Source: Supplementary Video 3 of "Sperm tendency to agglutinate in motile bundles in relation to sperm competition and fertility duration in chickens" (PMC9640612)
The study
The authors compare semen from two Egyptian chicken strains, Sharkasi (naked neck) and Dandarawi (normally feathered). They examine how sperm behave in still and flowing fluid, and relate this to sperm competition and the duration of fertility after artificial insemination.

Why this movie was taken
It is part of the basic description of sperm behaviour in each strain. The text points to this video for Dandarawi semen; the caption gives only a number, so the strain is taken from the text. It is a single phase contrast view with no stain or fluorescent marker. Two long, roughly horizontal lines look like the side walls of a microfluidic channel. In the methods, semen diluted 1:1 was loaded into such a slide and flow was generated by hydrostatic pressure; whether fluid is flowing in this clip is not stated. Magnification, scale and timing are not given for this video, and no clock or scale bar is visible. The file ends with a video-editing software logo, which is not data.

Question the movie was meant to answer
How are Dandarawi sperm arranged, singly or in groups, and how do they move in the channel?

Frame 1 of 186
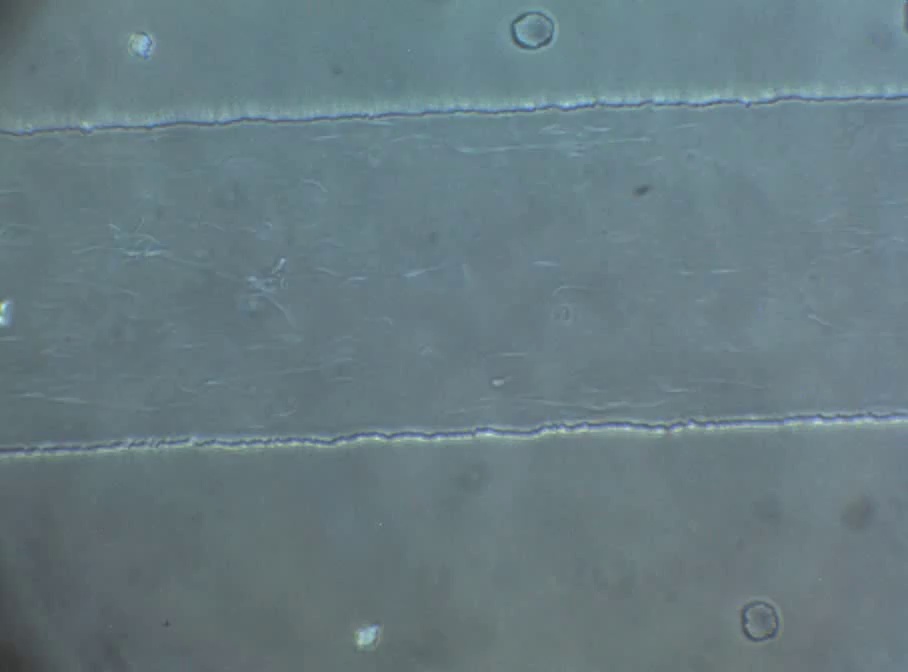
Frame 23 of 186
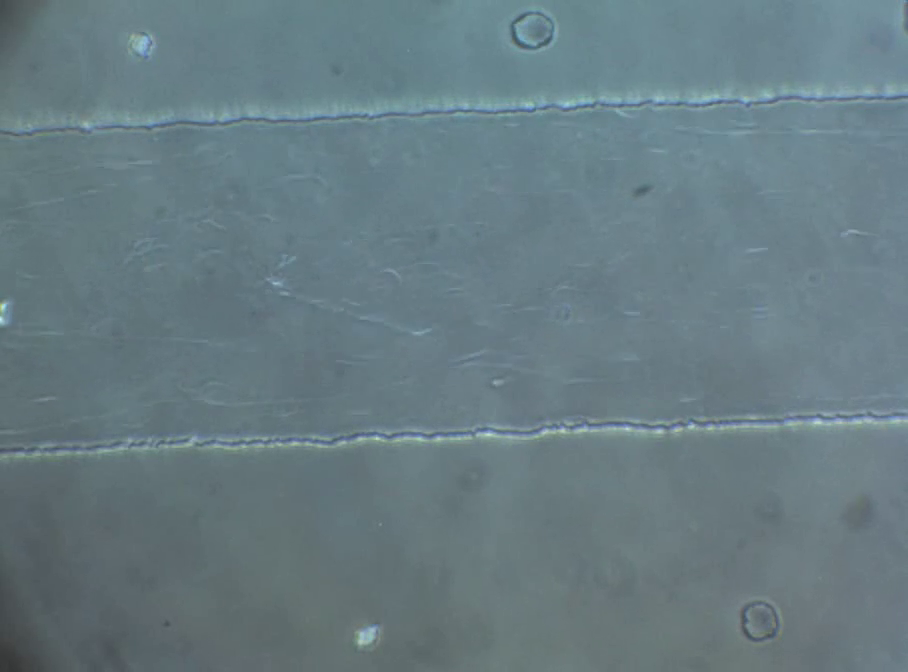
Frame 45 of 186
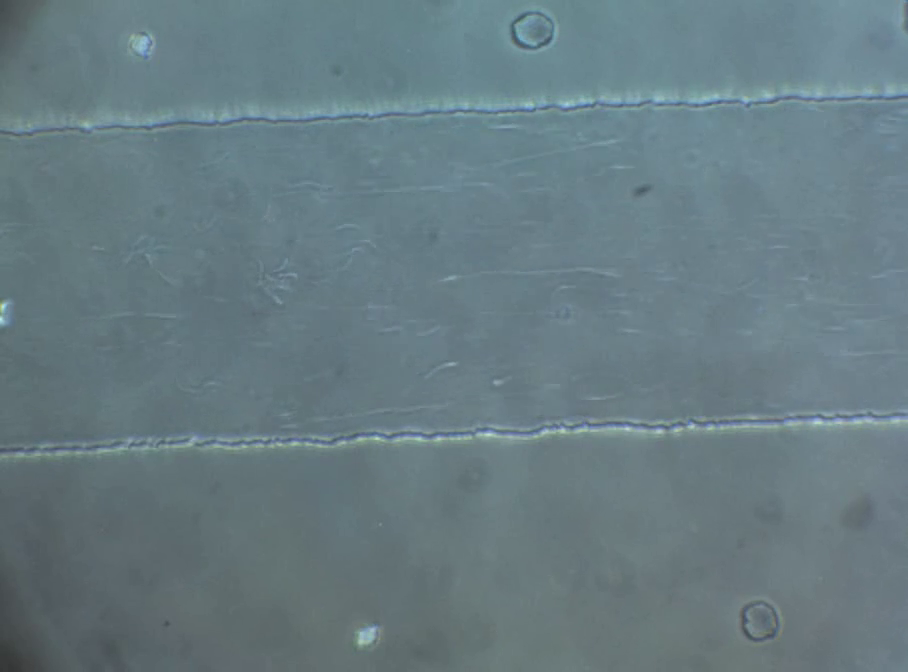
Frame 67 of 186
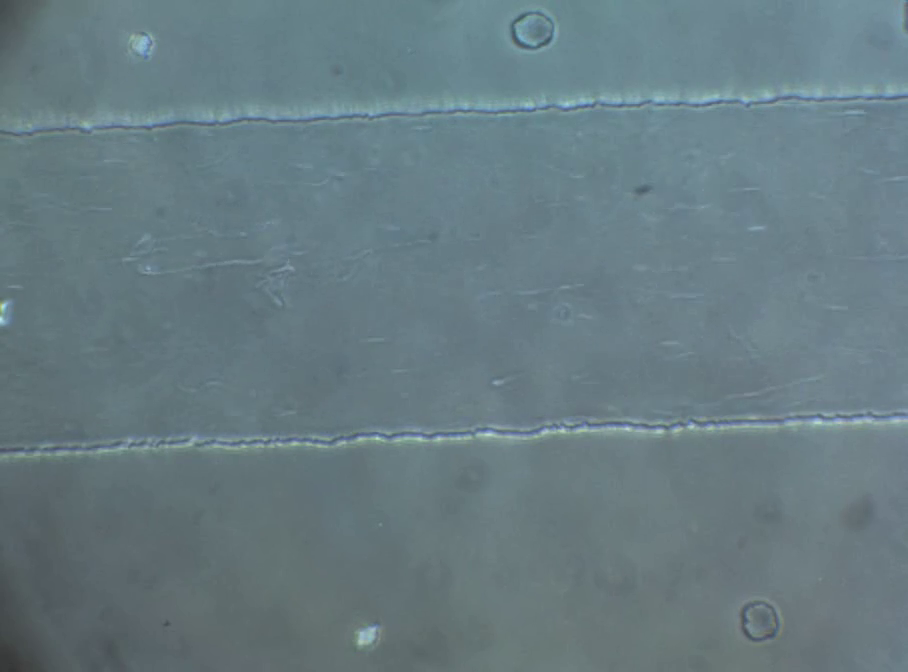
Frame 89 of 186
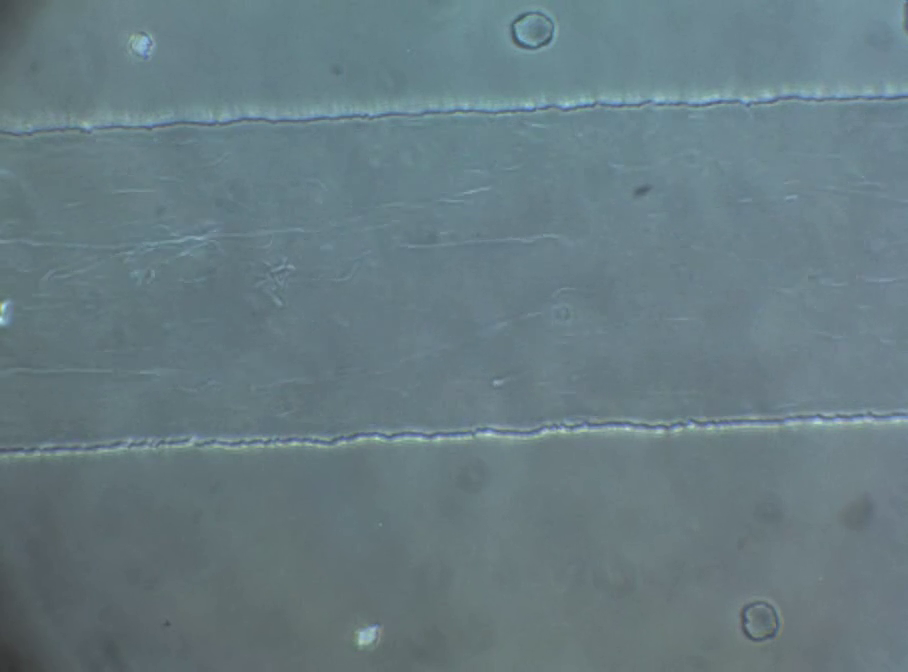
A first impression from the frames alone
Two tethered tangles act as a leaky trap, passing strands from one to the other. Seen: both sites persist for most of the live clip while strands arrive, slow, hook or bow, span the gap and are drawn past. The upstream site rearranges more than the downstream one. Established: adhesive or entangled material can hold filaments against drag. Inference: a few anchored sperm may catch passing sperm and release them as longer joined strands, so the flow could build temporary groups as well as break them. Whether strands leave longer than they arrive has not been measured.

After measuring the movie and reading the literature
Stuck sperm clumps snag passing sperm threads
In one movie of rooster semen, two stuck clumps of sperm held or slowed all three long sperm threads followed past them; one thread left longer, another came apart, and no joining of threads was shown.

Rooster sperm stick together into threads, and threads stick to surfaces. Here fluid carries Dandarawi sperm from left to right past two fixed clumps. The first reader saw a leaky trap that might also join strands into longer ones. The trap is supported. The joining was not shown, and could not be tested without stains, depth or single-cell resolution.

Both clumps are visible in frames 1-135, although a correlation test separates only the downstream one from background. Three long threads were followed, and all three were held or slowed at the upstream clump; two were clearly affected by the downstream one. The first already bridges the clumps when the movie opens, frees itself upstream at frames 9-11 and leaves the downstream clump at frames 29-33. This is the only hand-off, one of three, and its start was not filmed. The second hooks the upstream clump with its trailing end, slows from 12 to 8 pixels per frame, recovers to about 14, and passes the downstream clump freely. The third slows from about 14 to 5, recovers to about 12, and sags onto the downstream clump.

Do threads leave longer? One of three does: the second grows from about 150 to 200 pixels by an automatic measure, mostly as it clears the upstream clump; stricter thresholds break it into shorter runs in several frames. Its brightness rises by about 45% and then falls below the start, which favours stretching or straightening over joining, but brightness is a poor count of cells. Two comparison threads away from the clumps show no trend in length, so the gain may depend on contact; one of them is too faint to measure automatically. That leaves joining possible. One of three threads comes apart, at frames 119-122, well downstream; sliding apart of overlapping threads is not excluded. For the first thread, the automatic check went against my earlier reading: no continuous stretch, only a knot falling behind and separating.

So what is seen is snagging, slowing and release. Adhesion, the surface involved, and any stretching or joining are inferred.

One of four other movies, Video 1 of Sharkasi, shows anchored tufts holding threads under flow, but no hand-off. The source paper reports sticking to walls, and shorter, thinner Dandarawi bundles. The same group's Sharkasi paper already reports anchored threads catching single sperm and shorter bundles. What is left is small: three filmed threads in a second strain, slowed and released, with mixed fates.

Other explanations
1. Clumps join captured sperm into longer strands (first reader). For: S2 leaves longer, most of the gain occurs at U, brightness rises for a time, and 2 of 2 comparison threads show no lengthening trend. Against: no retained brightness gain; S3 comes apart; a 230-280 px thread passes off the sites. Not excluded: 0.25.
2. Overlap at different depths without contact. For: single projected view; S2 passes D freely; S3's separation could be two overlapping threads sliding apart. Against: hooking, bridging and pay-out at fixed points. 0.15 for all three events, more for S3's separation.
3. Upstream swimming slows threads. Reported for Sharkasi (PMC9338266); may explain S1's lagging knot. Against: the slowing is centred on the sites. 0.15 as main cause.
4. Slow layers near floor or ceiling. May explain S1's knot (about 12 px/frame against 16 for the leading end); does not explain S2 slowing and then recovering. 0.1 for the slowing.
5. Compression or splice. Difference spikes every 30 frames look like keyframes; no cut found before frame 135. Under 0.03.

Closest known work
PMC9338266 (opened in passages) is nearest. Sharkasi bundles under flow adhere to walls and debris by their free heads, and long threads catch single sperm and shorter bundles and grow. Same: anchored threads that catch others. Left as new: in Dandarawi, filmed slowing followed by release (3 threads), with one lengthening and one separation; no joining. Those outcomes were not in the passages read.
PMC4538384 (opening of abstract only): bacterial flocs stick to pillars and are sheared into streamers; similar mechanics, different cells.
PMC9535079 (opening of abstract only): bull sperm clusters exchange members; no anchored trap.
PMC9591104 (opening of abstract only): bull sperm bundling in different media; no flow trap.

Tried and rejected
My earlier claim that S1 stretches in open flow is withdrawn: the automatic check finds no continuous lengthening, only a gap between knot and thread. The general claim that departing threads are stretched or broken is narrowed to 1 of 3 each. Cross-correlation near the sites is biased by fixed texture; patch correlation does not separate U from background. Brightness is kept only as a weak check; in the faint thread C200 it varied from 670 to 3173 at nearly constant length, so it cannot count cells. The Video 1 tuft correlation and Video 4 kymograph were lost to a memory error and not rerun. No micrometre conversion: this clip has no scale.

